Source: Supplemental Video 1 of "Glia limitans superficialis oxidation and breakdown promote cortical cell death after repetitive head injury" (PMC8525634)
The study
The authors thin a small window of skull over the barrel cortex of anaesthetised mice and press on it to cause a mild traumatic brain injury, once or again 24 h later. They study the glia limitans superficialis, the layer of surface-associated astrocytes beneath the pia mater, and the immune cells around it.

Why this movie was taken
It compares brain-resident myeloid cells between conditions by intravital two-photon microscopy through the thinned skull. Cx3cr1 gfp/+ reporter mice: green is GFP in CX3CR1+ myeloid cells, including microglia; red is Evans blue, injected i.v. to label vessels. The caption lists four parts in sequence: naive, single injury at 6 h, single injury at 30 h, and reinjury at 30 h (6 h after the second injury). Top panel: xy maximum projection; bottom: xz side view. Stacks are 180 µm deep (3 µm steps), filmed for about 30 min per part; the printed clock (h:min) appears to restart with each part. Scale bar 40 µm. Some frames carry white dashed outlines, whose meaning is not given in the available text.

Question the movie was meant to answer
Do the shape, arrangement, number or movement of the green cells differ between conditions, and where?

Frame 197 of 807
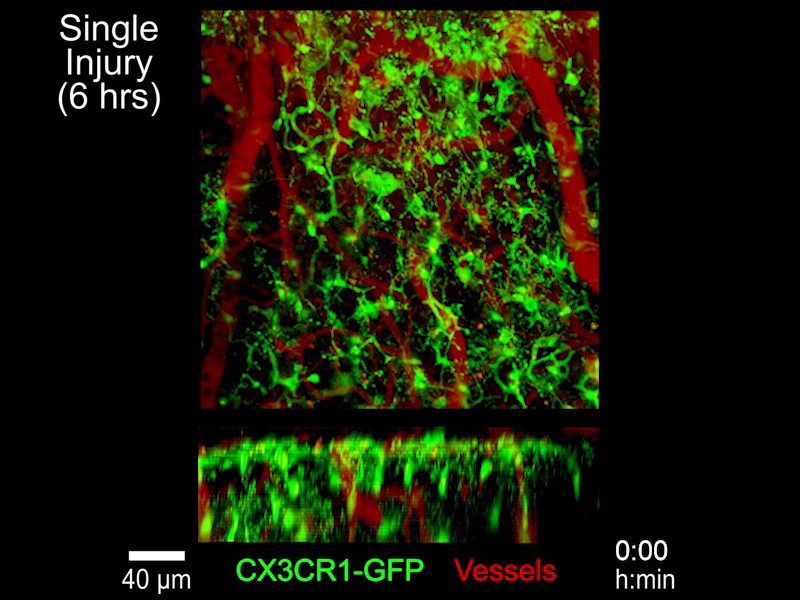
The CX3CR1-GFP cells here are the immune guardians of the cortical surface: mostly microglia in the parenchyma, plus macrophages along the pia and vessels and possibly monocytes, which also express CX3CR1. In the naive part, anchored microglia fill the depth almost evenly with small bodies and fine, shifting branches, while a thin layer of meningeal cells lies above them across a gap. At that border surface astrocytes, unlabelled here, form the glia limitans, sealing the brain beneath the pia. Work on similar compression injuries shows that ATP from damaged tissue, sensed through P2Y12 receptors, drives microglia to extend processes toward this barrier, forming honeycombs around stressed astrocytes or flattened "jellyfish" shapes where astrocytes have died. The experiment asks how this response evolves and whether a second injury alters it.

Six hours after one injury, the myeloid cells look reactive and uneven. Some remain finely branched, while others carry a few thick, curving processes that partly enclose dark spaces, possibly early honeycombs around astrocytes. Compact, rounded cells could be retracted microglia, macrophages or monocytes. In side view, GFP is concentrated in a nearly continuous band at the surface and falls to about a third of that below, a depth pattern absent from the naive field and suggesting a response focused near the barrier. Evans blue still fills the vessels without an obvious diffuse leak. Movement cannot be judged from this single frame, and the field is not the naive one.

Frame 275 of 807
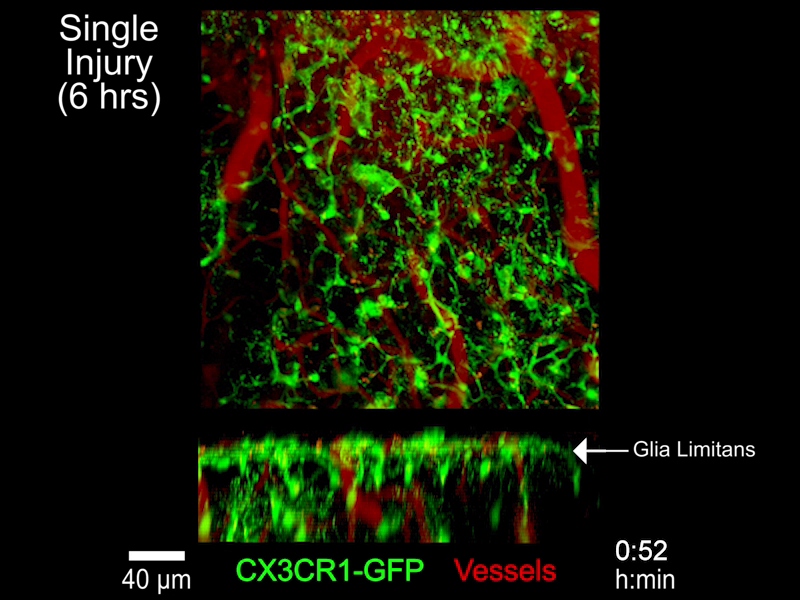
Over 52 minutes by the printed clock, the myeloid cells largely hold their positions while reshaping their processes, as resident cells guarding a damaged barrier would. The broad, lobed cell or cluster and the elongated cells hugging a vessel stay put. Deeper in the field, processes from neighbouring cells lengthen and join into a loop roughly 20 µm wide around a dark space, recognisable from about 0:24, while an older, slightly larger ring beside it thins on one side. A ring of this size would fit a honeycomb being built around an astrocyte. The looping network near the large vein loses its clear outline, and a flattened GFP sheet appears there by about 0:32. The sheet could be a microglia spreading into a "jellyfish" form to patch gaps left by dying astrocytes, probably guided by ATP; the tissue stays level in side view, so a depth shift is a weaker explanation.

The arrow now places the dense GFP band at the glia limitans. This band persists, supporting a sustained surface response rather than a brief burst of process extension; no wave of cells clearly enters or leaves. Evans blue haze between vessels peaks at 0:32, then falls, so it does not show a progressive leak. Part of the large vein disappears, more likely because less of the shallow meninges was captured than from lost flow.

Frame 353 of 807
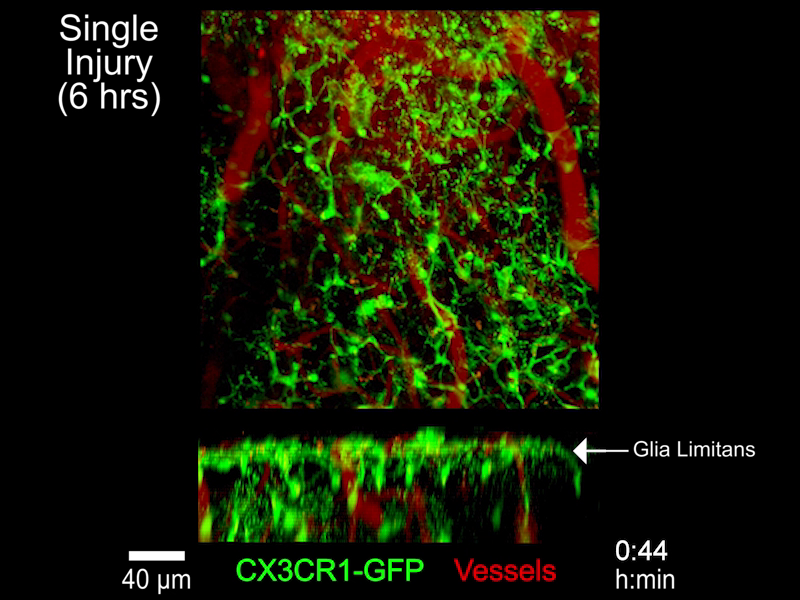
The myeloid cells have not reversed their response and repeated it. The clock returns to 0:00 and the same cells, sheets and vessels reappear in their starting states, so this is almost certainly the same recording replayed to 0:44, and it cannot count as further evidence of persistence.

The second viewing does show that the surface response remodels locally. One broad, veil-like GFP patch between the large surface vessels is present at the start and becomes looser and dimmer after about 0:36, while the flattened sheet noted earlier emerges after about 0:24 and is clear by 0:44. Individual microglia may be spreading and withdrawing lamellae along the injured barrier as local ATP signals change. Below them, the older ring of processes around a dark space thins out, leaving a compact cell beside it, even as the neighbouring loop closes and holds. Honeycomb-like rings can therefore be taken down and put up within the same hour, if that is what they are. Large cell bodies barely move, so motility is mainly in the processes. Part of a large vein fades late again, but the tissue remains level in side view, so the sheet exchange and the lost ring are more likely real remodelling than depth drift.

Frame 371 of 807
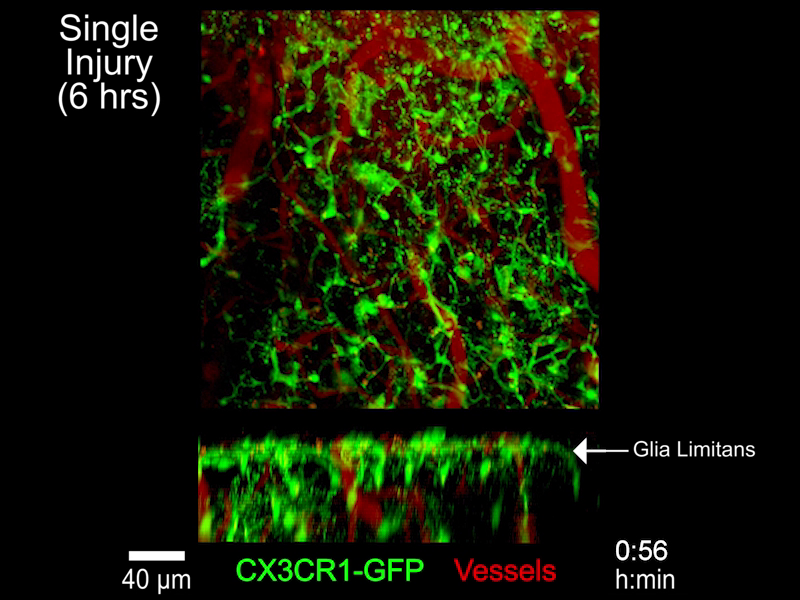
The myeloid cells mostly hold the surface response they have already built, with slow remodelling and no visible new recruitment. From 0:44 to 0:56 the flattened sheet keeps its place and outline, so it is more than a momentary extension, while the looser veil-like patch beside it stays in place but keeps thinning. That fits microglia spread as lamellae over stressed or dying astrocytes, some holding and some withdrawing, though without an astrocyte label the jellyfish identity remains a guess. Stalked cells beside them also stay anchored while their fine branches shift slightly.

The clearest reshaping is in the lobed cell below the sheet, which loses about a tenth of its area as its margin smooths, possibly drawing in short processes. The GFP band at the glia limitans continues unbroken, with no cells seen leaving it for deeper tissue. Evans blue in the vein beside the sheet and in nearby capillaries brightens and then dims at 0:56; the tissue hardly shifts in depth, so small changes in how much meningeal dye is captured explain this better than changed flow or leak.

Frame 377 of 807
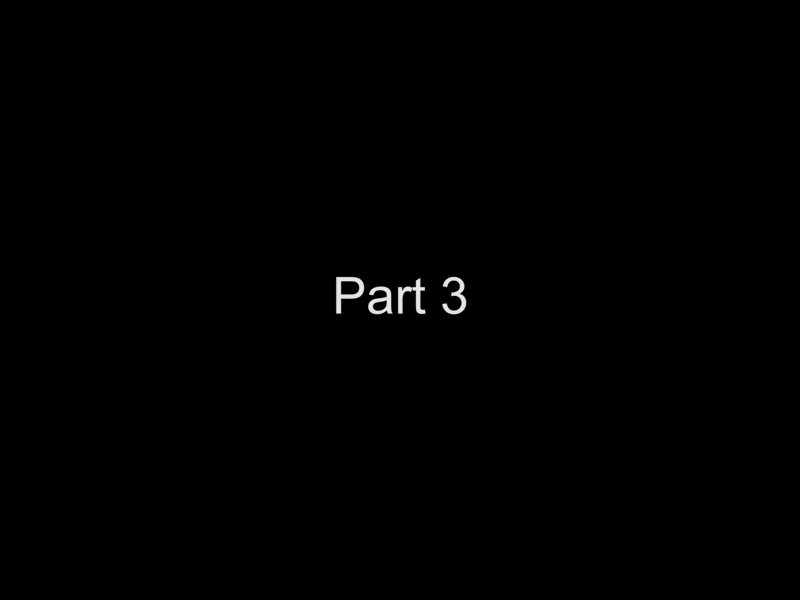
The myeloid cells show no further change before the 6 h recording ends at 0:56. Their last visible state is a reactive one, with anchored cell bodies, flattened sheets near the large surface vessels and a dense GFP band at the glia limitans. The title card then opens Part 3, listed in the caption as 30 h after a single injury, so nothing biological can be read from this frame.

The coming comparison should help separate a short alarm response from longer repair. Extracellular ATP is normally broken down quickly, so sheets or a dense surface band at 30 h would suggest continuing astrocyte stress, other signals or a lasting change in the cells. A return to evenly spaced, finely branched microglia would instead suggest that the barrier is recovering. If Part 3 shows another field or mouse, individual cells cannot be followed across the gap, only the overall pattern.

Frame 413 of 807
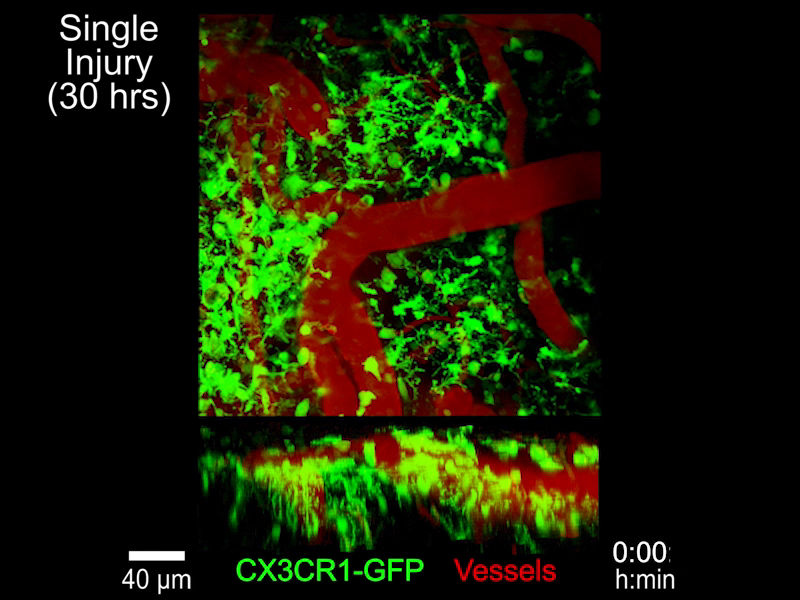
Thirty hours after one injury, the cortical surface is crowded with reactive myeloid cells, so in this field the response has not settled back to evenly spaced, finely branched microglia. On one side of the large surface vein, thick, short-branched cells pack together almost without gaps. Across the vein, individual microglia are easier to separate and keep short, bushy processes. Broad sheets like those at 6 h are not obvious, which could mean that urgent patching has given way to accumulation and debris clearance, but this is a different-looking field and individual cells cannot be matched.

Rounded or stubby GFP cells lie along and over the vein, probably meningeal macrophages or recruited monocytes. In side view, GFP fills a thick, uneven layer rather than a thin band, with some cells above the parenchymal mass. Migration and local division could both contribute. Evans blue overlaps many cells there, but projection could produce this without dye uptake. Movement cannot be judged at 0:00.

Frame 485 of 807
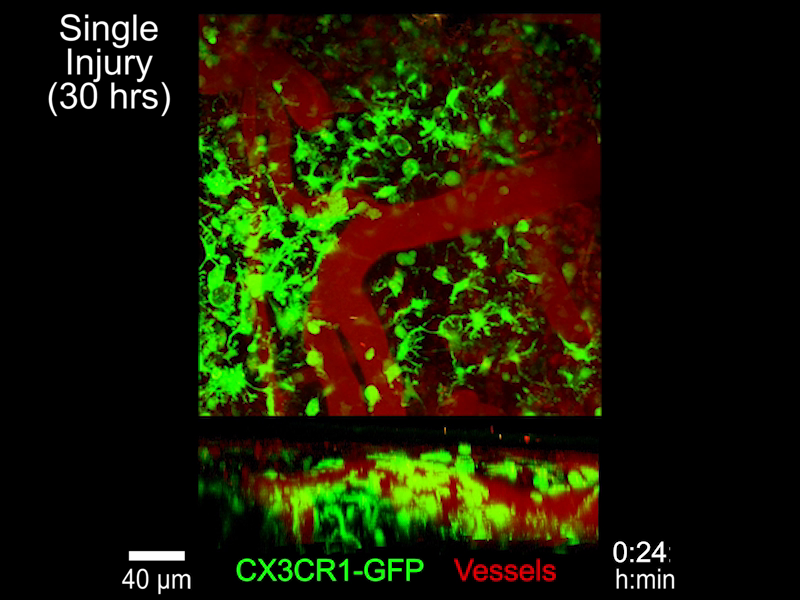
Most of the reactive myeloid cells 30 h after injury remain anchored over these 24 minutes, but one is plainly on the move. An oval GFP cell on the large vein sits still until about 0:08, then crosses the vessel's bend, covering about 33 µm by 0:22 (roughly 2 µm/min), and meets a cell reaching out from the bright cluster by 0:24. A monocyte or a vessel-associated macrophage could crawl like this; patrolling monocytes in other venules usually go faster, about 9 to 17 µm/min (PMC5742122). The movie cannot tell the inner wall from the outer. Rounded cells beside the vein and in the thin layer above it keep nearly the same places, as settled meningeal or perivascular macrophages would. One lobed cell on the lower vein spreads, and by 0:20 a compact body has parted from it.

Next to the vein, a microglia-like cell displays a fan of thick processes from about 0:12, and by 0:24 a fine curved process arches between it and a star-shaped neighbour, probably local surveillance. Some cells ring dark centres, perhaps engulfed debris or an enclosed astrocyte.

The apparent thinning of the crowd is not good evidence of cell loss: the tissue sinks in the imaged volume, mostly by 0:12, removing deeper cells from the projection. My earlier impression of gapless packing was therefore partly overlapping layers. Evans blue haze rises as side vessels fade, so drift or leakage could explain it.

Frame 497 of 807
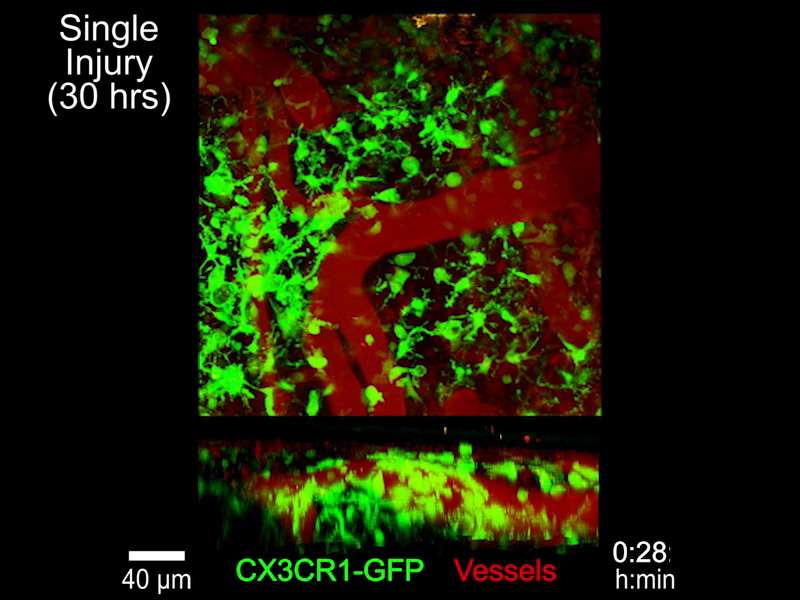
Most of the myeloid cells stay anchored over these four minutes, while two cells on the vein meet and part. At the vessel's bend, the cell that crawled across the vein now abuts another that has stretched out from the bright cluster, so at 0:24 they look like one body. By 0:26 the pair forms a hook, and by 0:28 two separate GFP bodies lie on the vessel, the stretched one now detached from the cluster. The two were already distinct at 0:22, so this is a contact between mobile cells, with no sign of division. Macrophages or monocytes could do this on either face of the vein wall, and which body is which after the contact is uncertain. The rounded cells nearby hold their places.

Below the bend, the fan of processes thins sharply by 0:26, but its main stem and the arched process survive, so that microglia-like cell is pruning rather than leaving. In the same step, the spread cell at the vein's edge gains an arm ending in a ring about 7 µm wide, still there at 0:28. A phagocytic cup would look like this, although nothing marks engulfment. A ring-shaped cell above the vein flattens, while another dark-centred one beyond the cluster persists, as a cell holding engulfed material might. Local remodelling thus continues at 30 h without visible mass recruitment.

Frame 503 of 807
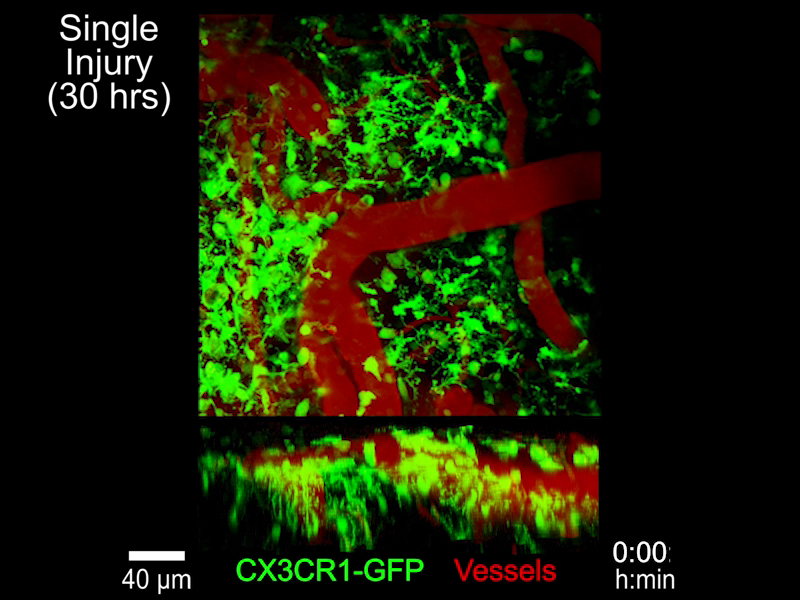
The myeloid cells have not abruptly packed together again: the clock returns to 0:00 with the same vein and cell pattern, so the 30 h recording is almost certainly replaying, and this is not new evidence of a response.

Setting its start against 0:28 shows which cells are stable. The large dark-centred profile in the dense crowd beside the vein is present at both times, as are rounded cells along the vein wall. A half-hour hold fits a phagocyte keeping engulfed material or processes wrapped around another cell, rather than a passing surveillance loop. Of two bright, lobed cells on the lower vein, only one has an obvious counterpart at 0:28; the other may have rounded up or moved, probably as a perivascular macrophage or monocyte would.

Evans blue is well confined at the start, with capillaries visible between the cells. Because the later volume includes more space above the sinking tissue, dye in the meninges could explain the later haze as well as leakage.

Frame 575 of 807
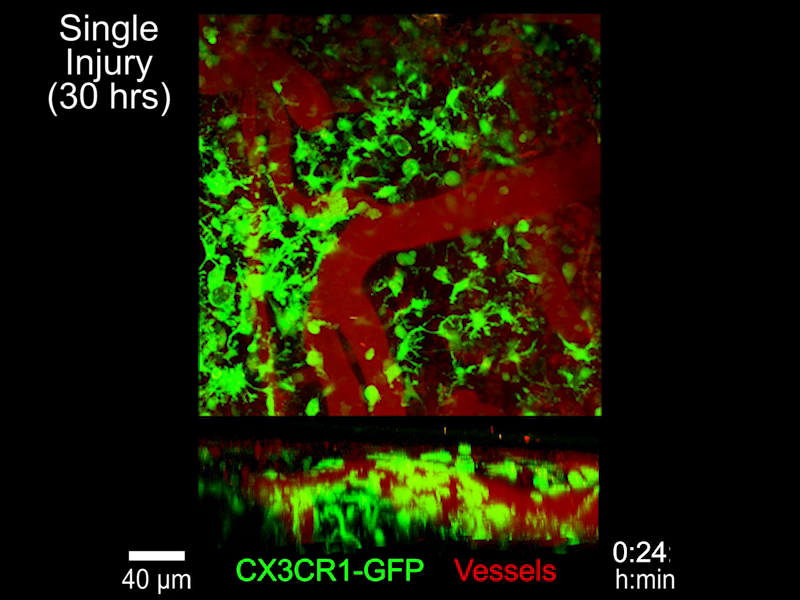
The myeloid cells are the same ones replayed to 0:24, so this adds no new evidence that the response lasts, but it does clarify the order of events. The lobed cell on the lower vein, whose fate was unclear, spreads at the vessel edge from about 0:10 and is star-shaped by 0:16. By 0:20 a compact body lies on the vein, apart from GFP remaining at the edge, and it then shifts a few micrometres along the vessel. A small cell could have left a larger one it was touching, or a macrophage could have shed its leading part. Its neighbour simply rounds up, and the meningeal cells above the vessel stay put while the oval cell again crosses the bend.

The fan of microglia-like processes is already partly visible by 0:08, so depth drift probably uncovered some of it. The arched process lengthens gradually from about 0:14 and reaches the neighbour by 0:24, with the tissue nearly level, which better supports real extension.

Evans blue haze rises mainly from 0:04 to 0:08, while the tissue sinks fastest and the side vessel fades, then levels off by about 0:12. That timing favours the depth shift over a steady leak.

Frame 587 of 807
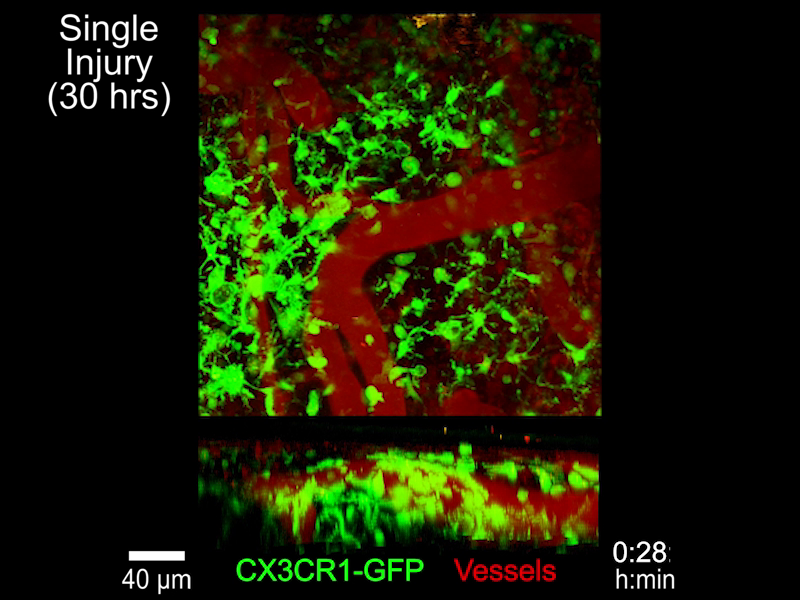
The myeloid cells here replay the last four minutes of the 30 h recording, so the encounter on the vein is the one already described and not a second example. Its order is clear: the crawling cell and the stretched cell abut at 0:24, make a hook together at 0:26 and lie apart as two bodies by 0:28. Brief contact between two vessel-associated macrophages or monocytes explains this best.

The second viewing adds a spiky cell at the far edge of the dense crowd, which smooths into a rounded body by 0:26 and stays rounded at 0:28. A microglia drawing in short processes would look like this. The fan below the bend loses most of its side branches in the same step, while its stem, its arched process and its star-shaped neighbour remain, so remodelling is cell by cell and even branch by branch. The tissue is nearly level here, which leaves little for depth shift to explain. The large dark-centred cell and the round cells above the vein persist, again arguing against mass movement.

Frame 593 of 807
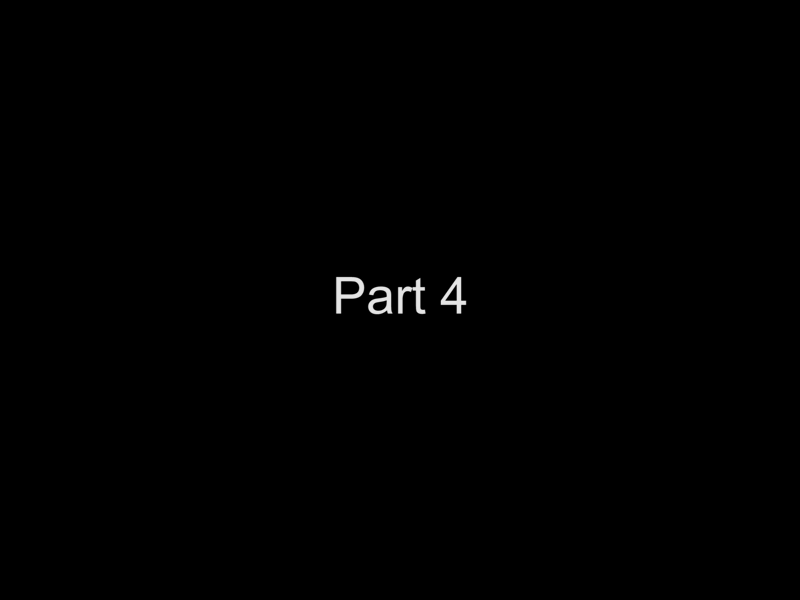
The myeloid cells show no further change before the 30 h recording ends at 0:28. Their last visible state is still reactive: thick-branched cells crowd one side of the vein, rounded cells sit along its wall, and a dark-centred cell persists. The title card then opens Part 4, which the caption gives as reinjury at 30 h, so this frame says nothing about the cells themselves.

The second injury strikes cells that have already responded once, and two comparisons matter. Part 3 matches the time since the first injury, and Part 2 the time since the latest one. If the cells can still answer fresh ATP from damaged astrocytes, sheets or honeycombs like those suspected at 6 h may return. In other settings, activated microglia lower P2Y12, which could blunt that answer; priming or extra monocytes could instead enlarge it. With different fields likely, only overall patterns can be compared.

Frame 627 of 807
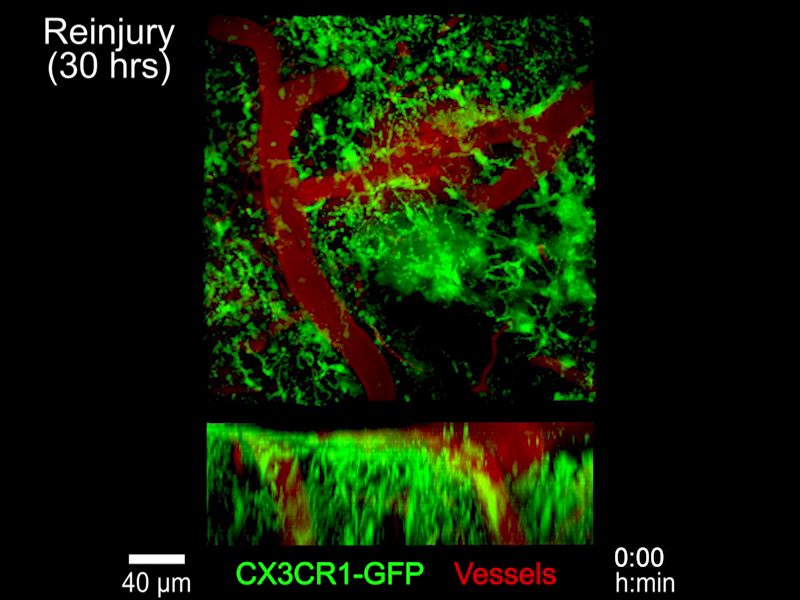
After reinjury, the myeloid cells look more disrupted and patchy than at 6 or 30 h after one injury. Small rounded or beaded GFP bodies crowd much of the cortex around the vein. They could be retracting microglia, fragments of dying cells or incoming monocytes. Thicker-branched cells survive in one sector, so the reaction varies over tens of micrometres.

Beside these cells, a broad, hazy GFP patch borders a zone almost empty of GFP. The patch could be microglia spread as sheets over failing astrocytes, or GFP from damaged or out-of-focus cells. The empty zone may reflect microglial death or withdrawal, and thin vessels there still contain Evans blue, so perfusion is not obviously lost. However, the naive field also had a patch almost without GFP and crossed by capillaries, so uneven depth, shadowing or a normal gap could produce this without injury.

In side view, GFP extends deep below the surface and hugs a descending vessel, perhaps as perivascular macrophages. Evans blue above could be a large surface vessel or leakage. Movement cannot be judged at 0:00.

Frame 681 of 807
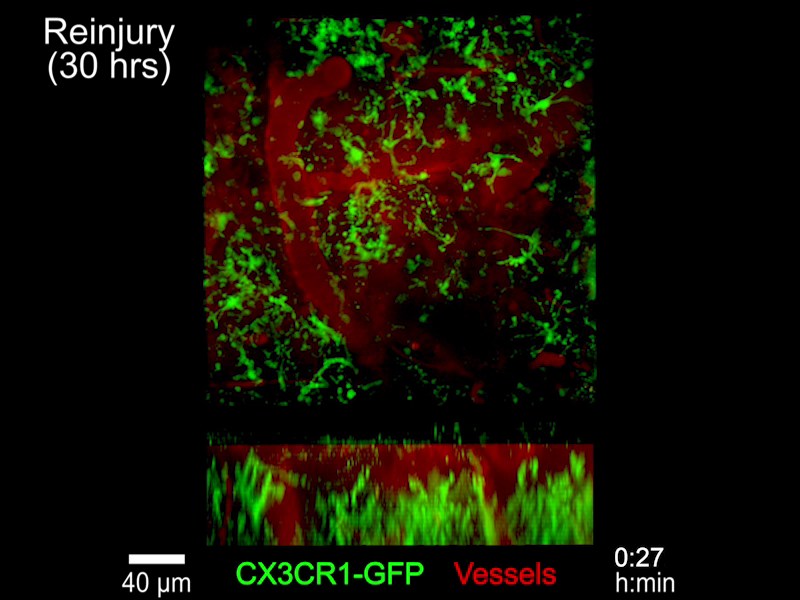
The reinjured myeloid cells show no organised migration toward the wound. Several hold their ground: a star-shaped cell beside the GFP-poor zone, its neighbour with one long process, and a beaded cluster next to the vein all keep their positions from about 0:09 to 0:27 while their fine branches shift slightly. These look like surviving microglia with few, thick processes.

The hazy GFP patch fades steadily from the start, losing about two thirds of its signal by 0:15 and uncovering separate cells and fragments, while the field outside the bright areas loses about a third. The tissue also sinks, but this patch lies in the upper part of the volume and sinking carries it further in, so depth shift alone does not account for the loss. Sheets withdrawing, or dying cells losing their soluble GFP, would both fit; no death marker separates them. The GFP-poor zone never fills, so no repopulation is visible, although the zone itself could be optical shadowing.

Evans blue haze keeps rising through 0:27, and its layer above the cells thickens. Meningeal dye entering the volume could explain part of this, but leakage from injured surface vessels remains a serious possibility.

